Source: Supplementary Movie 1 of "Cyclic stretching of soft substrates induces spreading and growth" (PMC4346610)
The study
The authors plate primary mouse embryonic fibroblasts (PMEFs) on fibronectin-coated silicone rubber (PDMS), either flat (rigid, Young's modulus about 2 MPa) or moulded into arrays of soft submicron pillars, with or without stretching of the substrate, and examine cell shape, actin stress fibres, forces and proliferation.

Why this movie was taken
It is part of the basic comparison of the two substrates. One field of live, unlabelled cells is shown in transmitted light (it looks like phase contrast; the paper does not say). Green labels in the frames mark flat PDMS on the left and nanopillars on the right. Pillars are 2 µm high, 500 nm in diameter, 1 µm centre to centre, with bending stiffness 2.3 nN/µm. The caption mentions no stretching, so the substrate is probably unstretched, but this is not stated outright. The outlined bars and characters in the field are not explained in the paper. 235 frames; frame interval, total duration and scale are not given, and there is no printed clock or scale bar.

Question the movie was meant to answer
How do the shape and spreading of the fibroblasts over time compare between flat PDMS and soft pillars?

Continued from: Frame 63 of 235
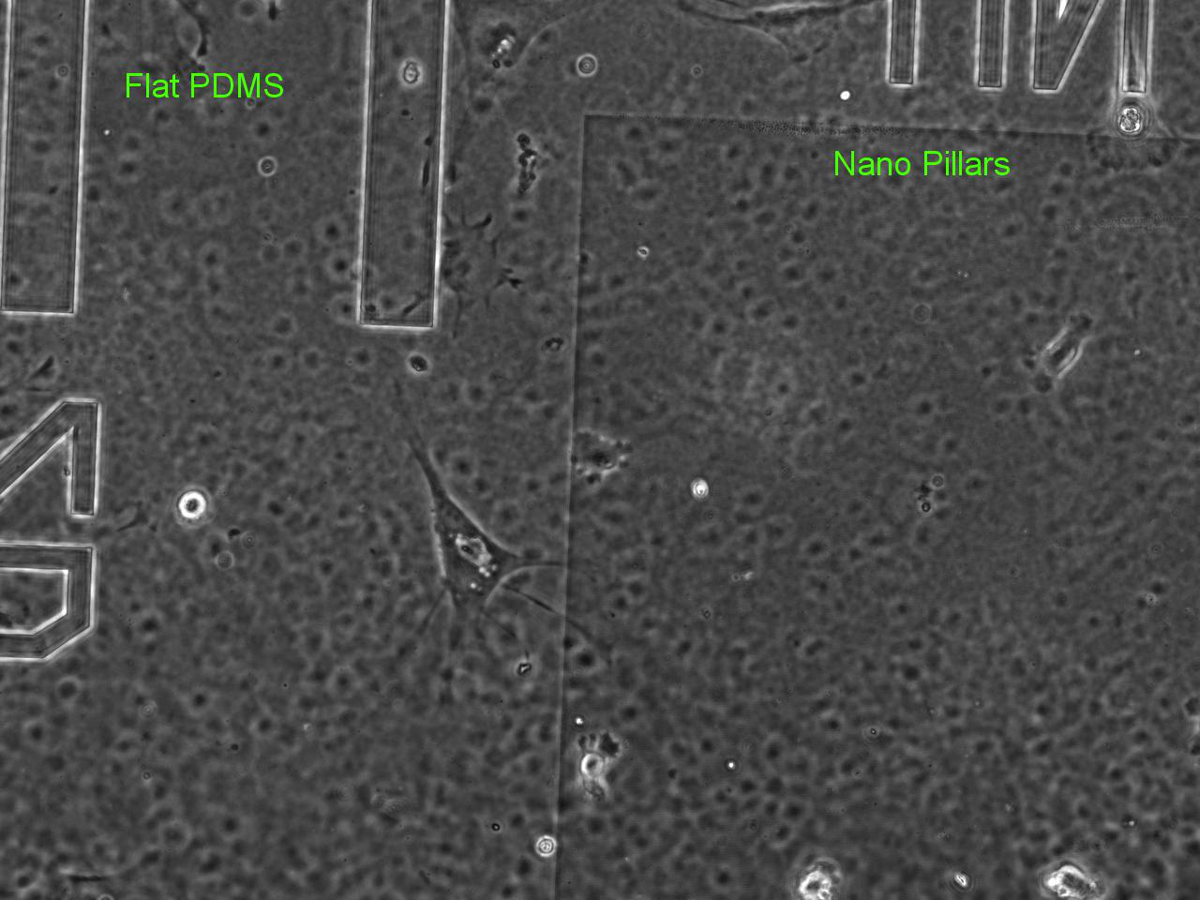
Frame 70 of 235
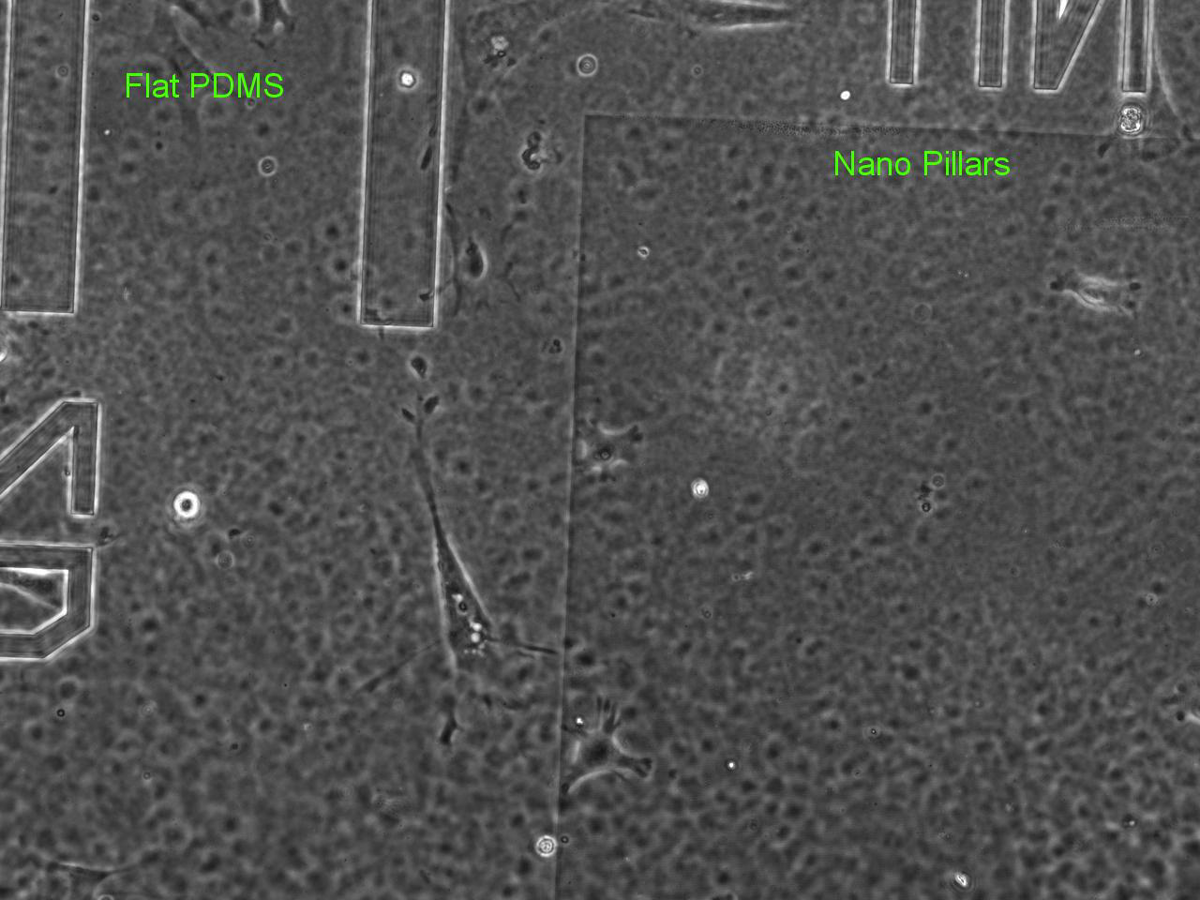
The fibroblast on flat PDMS converts a multi-cornered shape into a directional one without rounding, while pillar cells again change shape by collapsing and respreading. The triangular flat cell lets go of its boundary-facing corner, narrows, then shifts its body away from its long process. That process lengthens and splays at its tip, as expected if it stays anchored while traction at the broader end draws the body along. New thin extensions leave that end, one reaching the boundary. The small body I called a stuck fragment disappears, so it detached or was retrieved.

On the pillars, the far-right cell rounds, respreads as a fan and becomes bipolar along a new axis. The lower boundary cell also rounds, then holds a star shape with concave edges for several frames, and the left cell regains such edges. Myosin tension at several corner adhesions probably makes this small shape steadier than a two-ended one. The two lowest pillar cells can no longer be followed.

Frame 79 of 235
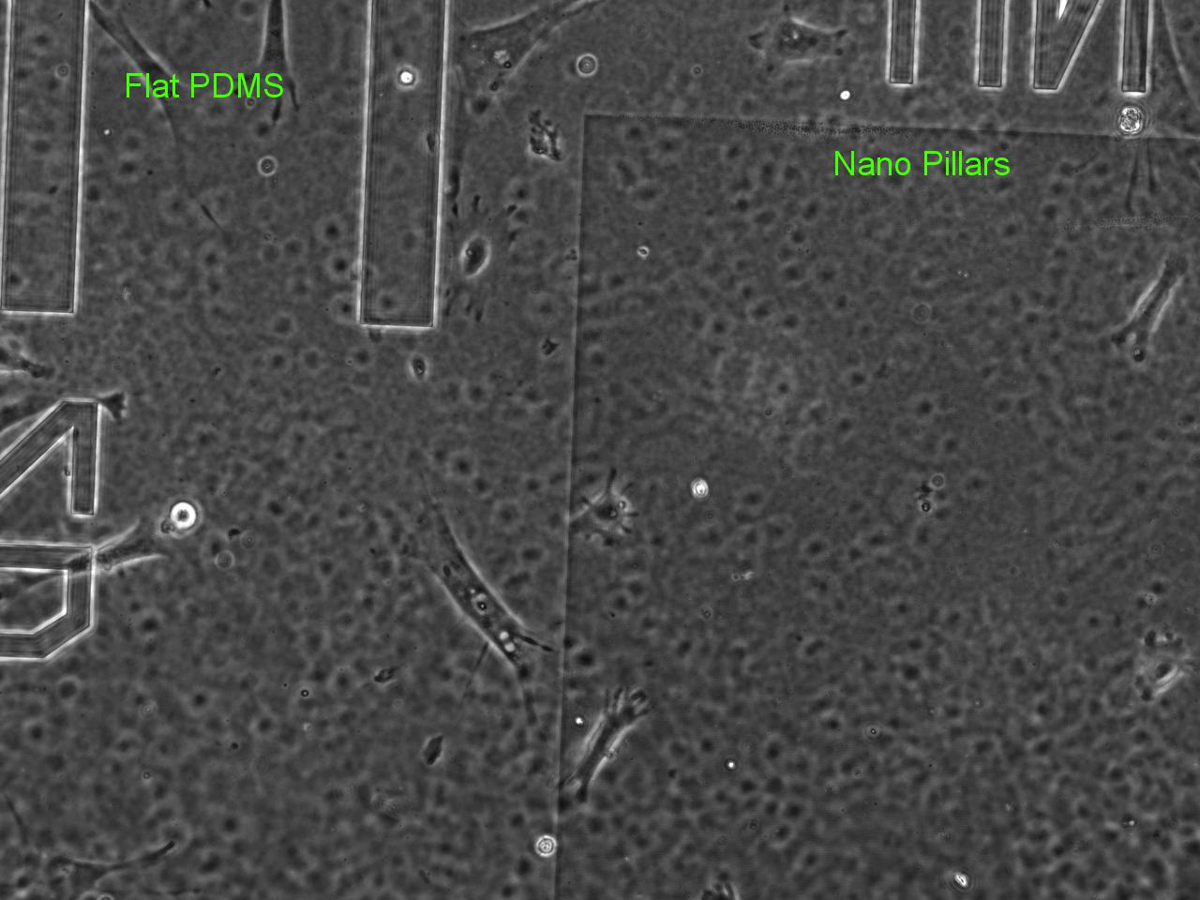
Abrupt rounding and respreading now appears in fibroblasts on both substrates, so the difference lies more in how large a shape each cell rebuilds. On flat PDMS, the cell inside the lower character rounds completely, then extends a ragged protrusion and a long process past the outline within a few frames. Another, above the pillar field, also rounds and becomes elongated again. Neither yields visible daughters, so contraction with adhesion loss is likelier than mitosis, though migration over raised outlines could contribute. The long flat cell instead shortens its rear process gradually into a spindle without rounding. Its lower side process breaks contact, leaving a small body, probably an adherent fragment.

On the pillars, the far-right cell rounds, then holds a bipolar shape on a new axis. The left cell rounds from its star shape into a spiky patch, while the lower boundary star becomes bipolar without visible rounding. My suggestion that multiple corners make small cells steadier therefore looks weak.

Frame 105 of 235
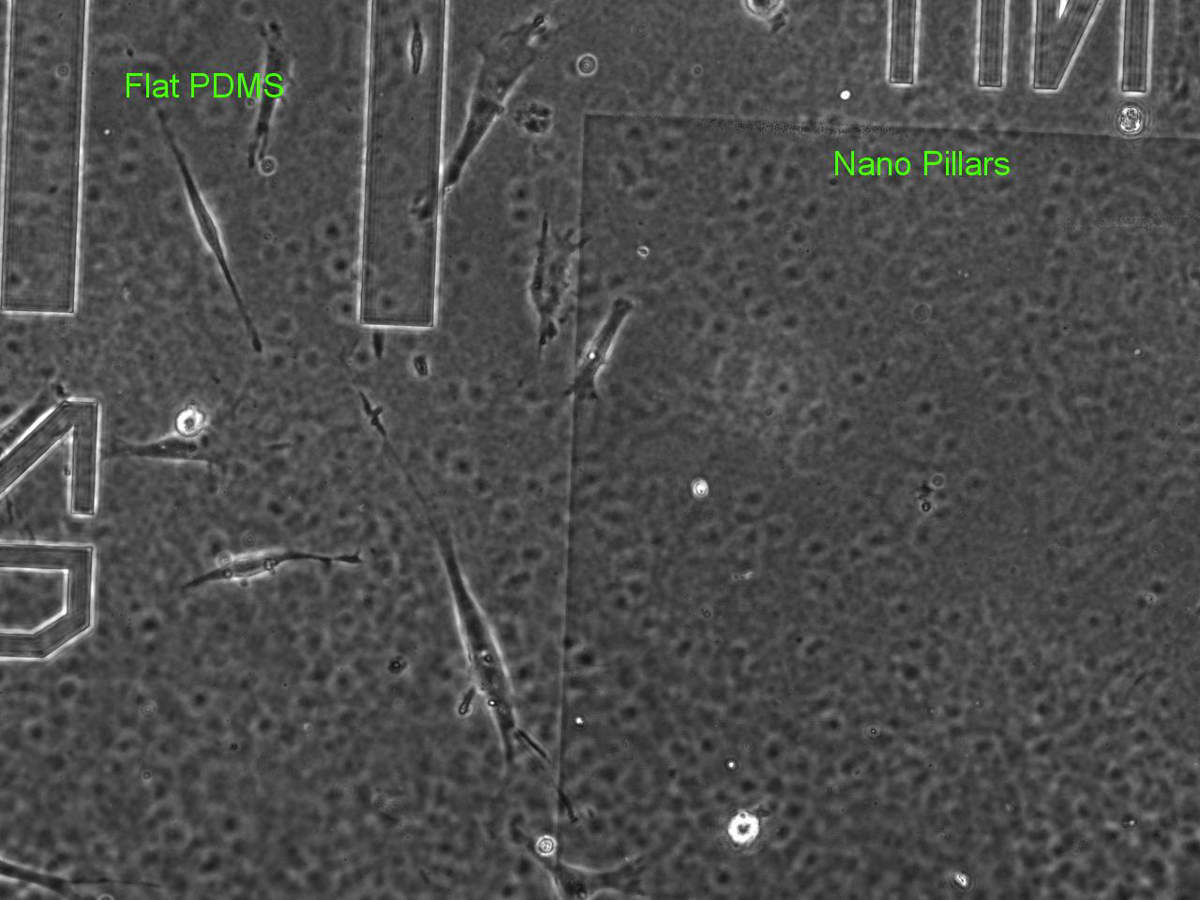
Fibroblasts on flat PDMS now hold very long shapes while migrating. The spindle near the boundary advances its body along its axis while its rear process draws out into a thin tail with a splayed tip. That fits a rear adhesion outlasting the traction at the front, and a rigid surface can bear the load. Flat cells can still collapse, then rebuild. The cell from the lower character leaves the outline, compacts into a bright body beside the round one near frame 82, respreads with many arms within a frame or two and becomes a long spindle. The one above the pillar field rounds near frame 84, then elongates.

By about frame 90 a second spread cell lies against the round body, separate from the many-armed one. It may have been hidden there, or the brief rounding may have been a division; no dividing figure is seen, so this stays open. The round body then moves with that neighbour, probably loosely attached, so it was poor evidence about how flat PDMS affects spreading.

On the pillars, low adhesion does not prevent migration. The left cell compacts, travels along the array while respreading, rounds again and ends short and bipolar at the boundary. One lower cell becomes bipolar, then rounds abruptly; after cells meet there, identities are uncertain. Both right-hand cells lengthen and leave the field.

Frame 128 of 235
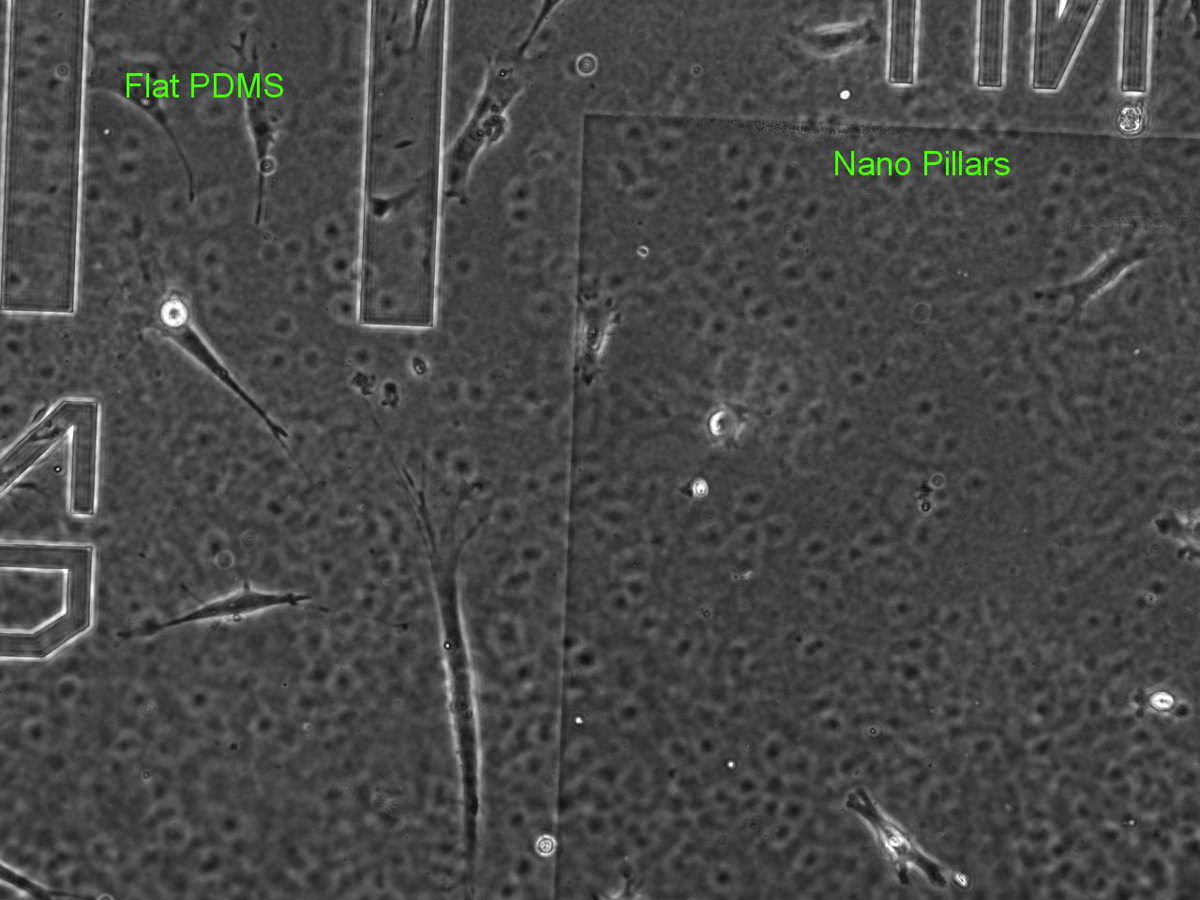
A fibroblast now tests both surfaces itself. The cell beside the boundary is a spindle on flat PDMS, then shortens as it straddles the edge, rounds there, and ends short and ragged at the pillar margin. Its loss of length fits tension outpacing weaker adhesion on the pillars. Since it moved toward the softer side, rigidity alone does not dictate direction.

On the pillars, the cell that reached the boundary earlier alternates between rounding and short bipolar forms several times as it moves back across the array, ending rounded. The lower round cell respreads, rounds completely again near frames 121-122, then becomes bipolar with forked ends and no visible daughters, so adhesion loss explains its rounding better than mitosis.

On flat PDMS, the long spindle pulls its thin tail in near frame 107, leaving the forked tip behind as a small body, and stays stretched as it does so. New branches then grow from that end, so the tail is probably protruding again, not just trailing as I implied; retraction fibres may contribute. The round body beside the characters moves with its reorienting neighbour, supporting loose attachment.

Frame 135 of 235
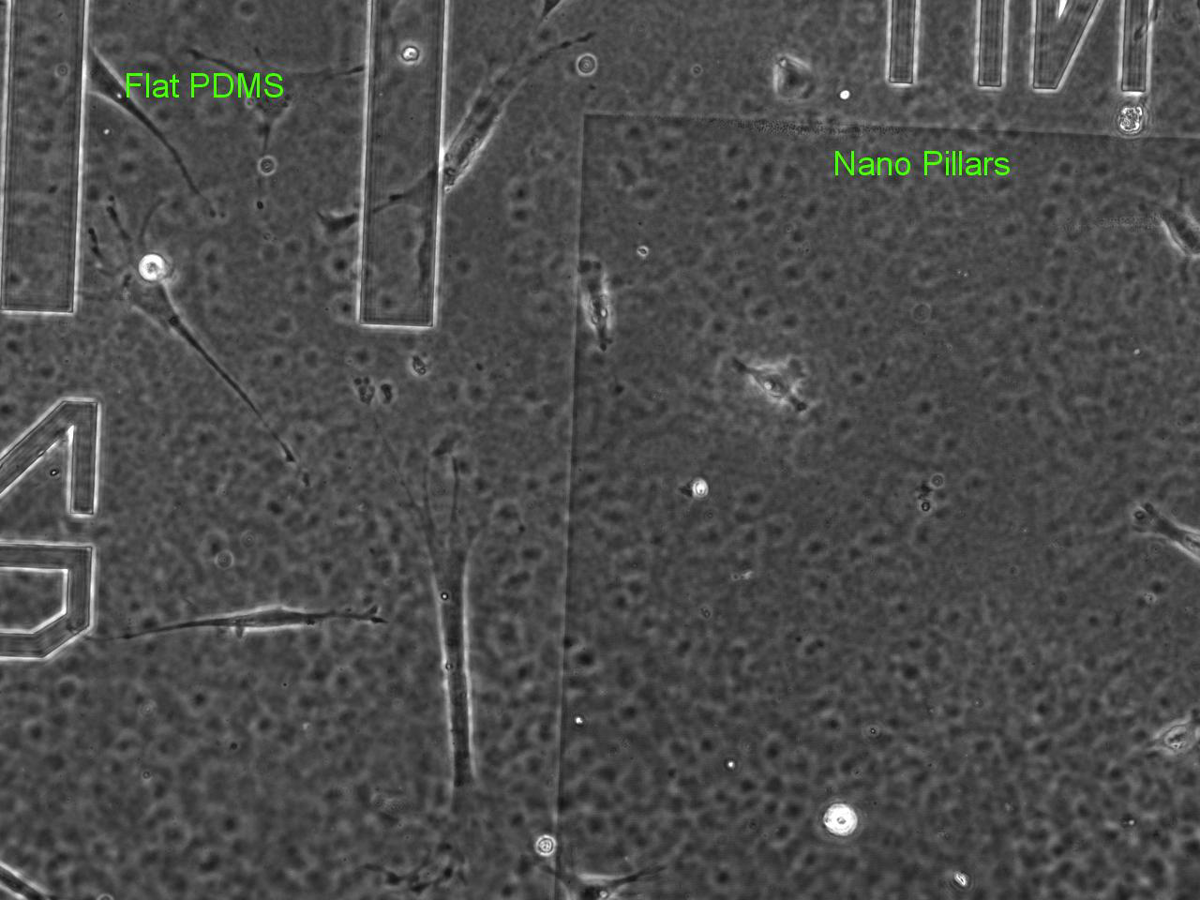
The fibroblasts keep the same contrast: those on flat PDMS lengthen while remodelling, and those on the pillars lose and rebuild small shapes. The central pillar cell respreads into a bipolar form, pulls back into a ragged patch, then becomes bipolar on a new axis. The upper-right one rounds and re-elongates. The lower forked cell collapses within about a frame and stays bright and round. Adhesion loss under myosin tension fits, but mitotic rounding is now a fair alternative, since it has not respread and no daughters are visible.

On flat PDMS, the cell carrying the round body sends branched arms past it, and the lower spindle extends one tip. The long spindle withdraws its unbranched end toward the branched one while staying stretched, so it may be reversing polarity, with the former tail becoming the front. Flat cells still contract too: the one above the pillars alternates between compact and elongated, and a small one in the bar rounds.

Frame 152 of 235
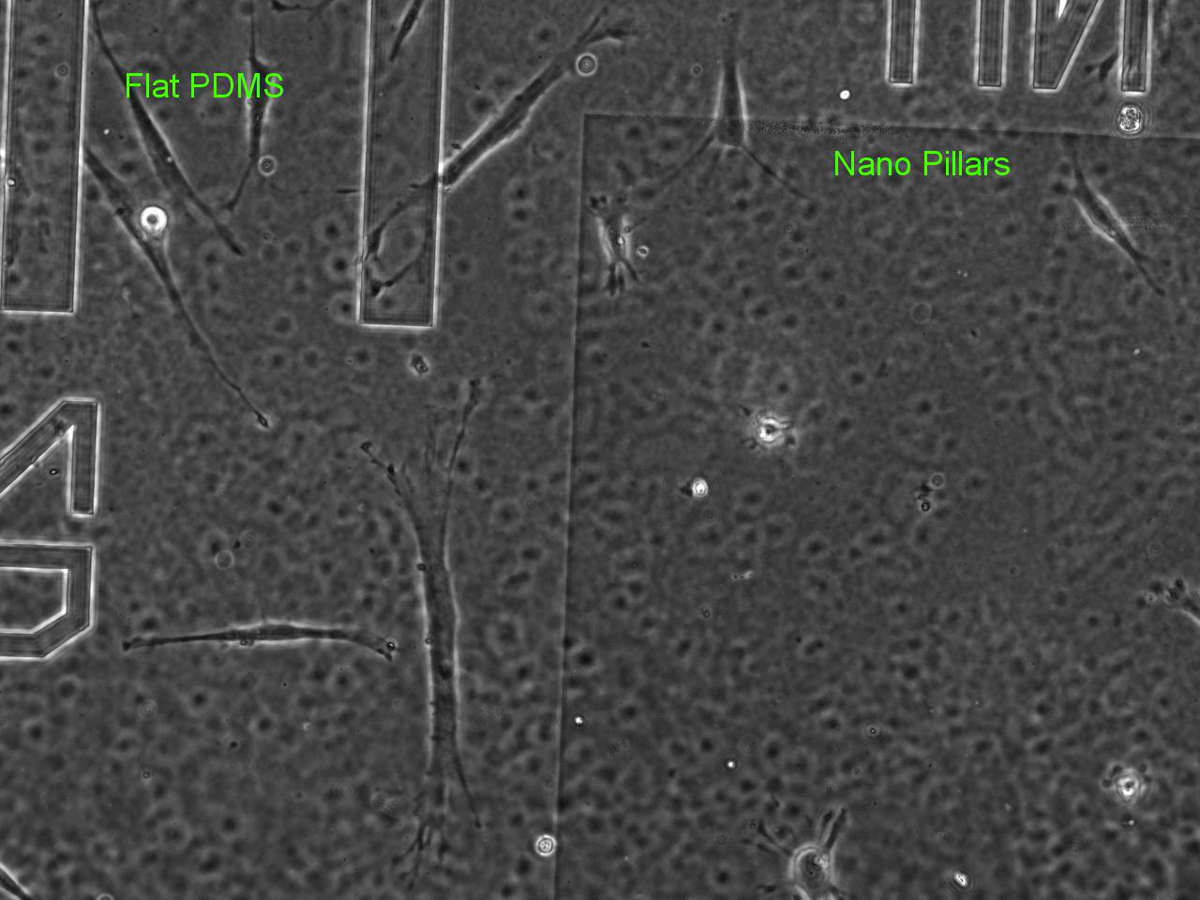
The fibroblasts on the pillars still lose and rebuild shape several times while those on flat PDMS extend or reorganise without collapsing. The bright lower pillar cell I considered possibly mitotic respreads into one spiky cell with no daughters visible, so adhesion loss again explains its rounding better. The central cell elongates, rounds abruptly, regains a bipolar shape and collapses again. The boundary cell and both right-hand cells also round, and they recover to different degrees. Protrusion machinery evidently survives each collapse; stable anchorage is probably what fails.

On flat PDMS, the cell above the pillars stops alternating, elongates toward the array and ends three-armed, its body near the edge and two slender arms on the pillars. Probably firm adhesions on the rigid side hold it while it explores the softer one. The long spindle now has branched arms at both ends, though a neighbour may contribute below, so my polarity-reversal idea looks weak. The small round cell in the bar has probably respread into a spindle.

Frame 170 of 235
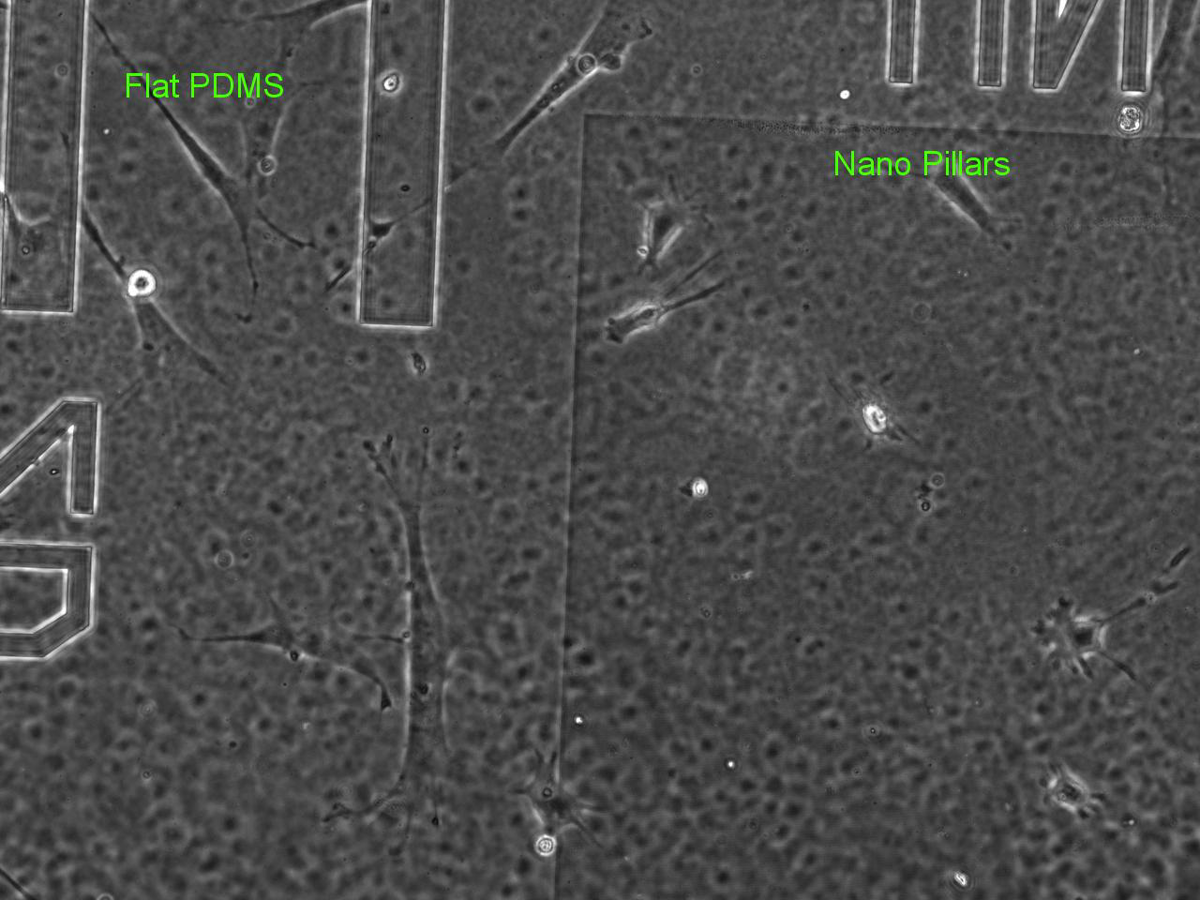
A fibroblast that crosses onto the pillars now repeatedly loses and rebuilds its shape. The three-armed cell at the edge pulls its body fully onto the array, shortens, stretches into a bipolar form and rounds. It re-elongates, rounds again and respreads as a small ragged triangle. Its rigid-side adhesions therefore did not hold it, as I had guessed. Having alternated on flat PDMS too, it may be intrinsically unstable, so this supports a substrate effect without proving one.

The central cell collapses twice: it reorients and compacts near frame 162, stretches along a new axis as it travels, then rounds, leaving thin strands along its former axis, probably retraction fibres still attached. Its neighbour by the boundary and the lower-right cell also round, and each respreads as one cell.

On flat PDMS, the short horizontal spindle loses about half its length, then re-extends without rounding and reaches its long neighbour, which stays stretched with branched ends. The diagonal cell draws its rear out of the bar while broadening its front. A small angular body remains on the thinning tail, either a stuck fragment or part of a neighbour. The small cell in the bar shortens and rounds again, so flat PDMS is not fully protective.

